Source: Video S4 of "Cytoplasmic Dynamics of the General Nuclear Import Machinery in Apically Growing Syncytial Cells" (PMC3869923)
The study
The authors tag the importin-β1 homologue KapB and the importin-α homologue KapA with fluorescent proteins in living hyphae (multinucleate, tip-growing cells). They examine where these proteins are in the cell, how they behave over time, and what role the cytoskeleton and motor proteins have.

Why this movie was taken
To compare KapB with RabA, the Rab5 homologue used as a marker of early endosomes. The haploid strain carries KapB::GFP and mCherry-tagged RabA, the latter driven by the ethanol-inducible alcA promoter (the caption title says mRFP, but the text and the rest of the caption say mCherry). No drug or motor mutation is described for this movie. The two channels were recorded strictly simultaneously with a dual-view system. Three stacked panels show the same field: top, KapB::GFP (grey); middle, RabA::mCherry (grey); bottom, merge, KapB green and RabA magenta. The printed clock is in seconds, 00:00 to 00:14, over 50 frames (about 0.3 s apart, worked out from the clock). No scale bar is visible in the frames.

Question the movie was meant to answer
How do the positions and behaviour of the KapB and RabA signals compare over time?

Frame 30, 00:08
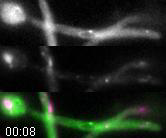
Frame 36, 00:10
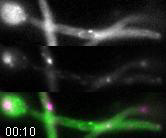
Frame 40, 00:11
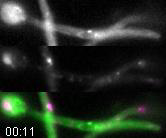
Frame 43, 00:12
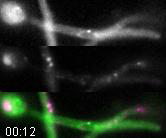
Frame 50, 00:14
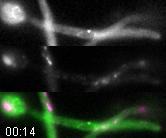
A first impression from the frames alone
A small KapB patch leaves the tip together with a RabA endosome. Frames: a faint KapB spot and a RabA punctum sit together at the rounded end at 00:10-00:11, then shift inward together as the RabA draws out into a streak. By frame 43 the KapB is lost in the cytoplasmic signal. Established: early endosomes in filamentous fungi move on microtubules by kinesin and dynein and can carry other cargo. Inference: a minor KapB pool rides on an endosome or shares its motor or track, which would be an unusual role for an importin-beta. It rests on one event, with a spot only slightly brighter than the cytoplasm.

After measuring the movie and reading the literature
Import protein leaves hyphal tip with an endosome
In one hyphal tip, in one movie, a faint spot of the nuclear-import protein KapB moved inward with a RabA-labelled endosome for about two seconds, and the authors had already arrowed and described this event in their Figure 5.

What could not be tested comes first. No RabA-only strain, no second tip and no adaptor or motor mutant carrying both labels is available, so whether KapB is attached to the endosome, and by what, is untested. Everything below concerns one event in one hypha of one movie.

A fungal hypha grows at its tip, and early endosomes shuttle along it on microtubules (established knowledge). The question is whether the nuclear-import receptor KapB rides with them.

The event is real. Near 00:10 a RabA spot reaches the rounded end, turns and moves inward, and a faint KapB spot makes the same hook in the same frames. From frame 35 to 40 the peaks lie within about 1.3 pixels, KapB being searched for only near RabA. KapB is 11-17% above cytoplasm, two to three times the noise, and is lost by frame 41-42. Of three RabA runs that could be linked for five or more frames, this one alone beats its time-shifted copies (0 of 38 as high). None of 1001 shifted paths away from a parked KapB patch matches it, though the best comes close (0.126 against 0.133).

Several measurements went the other way. KapB could not be tracked without RabA as a guide. Twenty-one of 1370 shifted paths score as high, all crossing the parked patch. The other two linked runs fail, although frames 9-12 of the bright outward run also carry some KapB. Across the tip KapB rises weakly with RabA, so a small bleed-through cannot be excluded without a single-label strain; the event's KapB-to-RabA ratio is higher than that trend, and several brighter RabA frames show almost no KapB.

So shared movement is likely, but riding on the endosome is inference: a KapB particle on the same track or motor would look the same. Videos S1, S3 and S6 lack RabA and show only related KapB movement.

The source paper already reports this. Figure 5 is made from this movie and arrows the same hook; the text says a minor KapB pool may move with RabA endosomes while many patches do not. Figures 2, 4, 6 and 7 contain no RabA. The nearest other opened papers show importin-alpha on Rab7a vesicles in axons and peroxisomes hitchhiking on early endosomes in this fungus. Only the statistical check of one published event is added here, so the value as a finding is low.

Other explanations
(1) mCherry bleed into GFP: about 8%, raised after the recheck. Against it being out of the question: outside the event KapB rises with RabA (slope 0.36, r = 0.46, not corrected for bleaching or brightness changes), and 15% of 106 bright RabA pixels exceed 10% KapB excess versus 3% of all pixels. Against bleed: the event's KapB/RabA ratio is 0.67, well above that slope, and f14, f15, f19, f20, f22, f23 have RabA excess 23-38 grey levels with KapB only -2 to +7, against RabA 14-18 and KapB 6-16 in the event. In the vertical hypha r = 0.10.
(2) GFP bleed into mCherry: about 1%. The static KapB spot (contrast 88) gives at most 6 in the RabA panel.
(3) Chance overlap, or one event chosen because it looks shared: about 15%. For: tracker failure, 1 of 3 runs, a margin of only 0.133 against 0.126. Against: 0 of 1001 shifted paths.
(4) KapB on the same microtubule or motor but not on the endosome: about 30%, not separable at this resolution. The paper raises a dynactin route through KapA-NudK.
(5) Drift: about 1%; the hypha stays in place.

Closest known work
PMC3869923 (source, opened): nearest; same movie, same event, same 'minor pool' reading. Left as new: only my shifted-path and bleed-through tests of that one event, no new biology.
PMC11982482 (opened): importin-alpha KPNA1 co-migrates with Rab7a/lysosomal vesicles in mouse axons; differs in importin, endosome type and cell, and KPNA1 is largely separate from importin-beta1 there.
PMC9882315 (opened): Woronin bodies and peroxisomes hitchhike on early endosomes in A. nidulans; same organism and carrier, different cargo.
PMC2718615 (not opened, listing only): importin-mediated retrograde signals carried by dynein in injured nerve.

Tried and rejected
Unconstrained ridge tracking of KapB failed. Whole-tip correlation peaks at zero lag (0.32) but is partly due to the parked KapB patch, so not used as evidence. The full shift null (21 of 1370) was explained only after locating all 21 on the parked patch. My first statement that other RabA runs carry little or no KapB was too strong: f9-12 carry 0.113, and 15% of bright RabA pixels show KapB. The S3 kymograph is noisy and partly clipped, used only qualitatively.

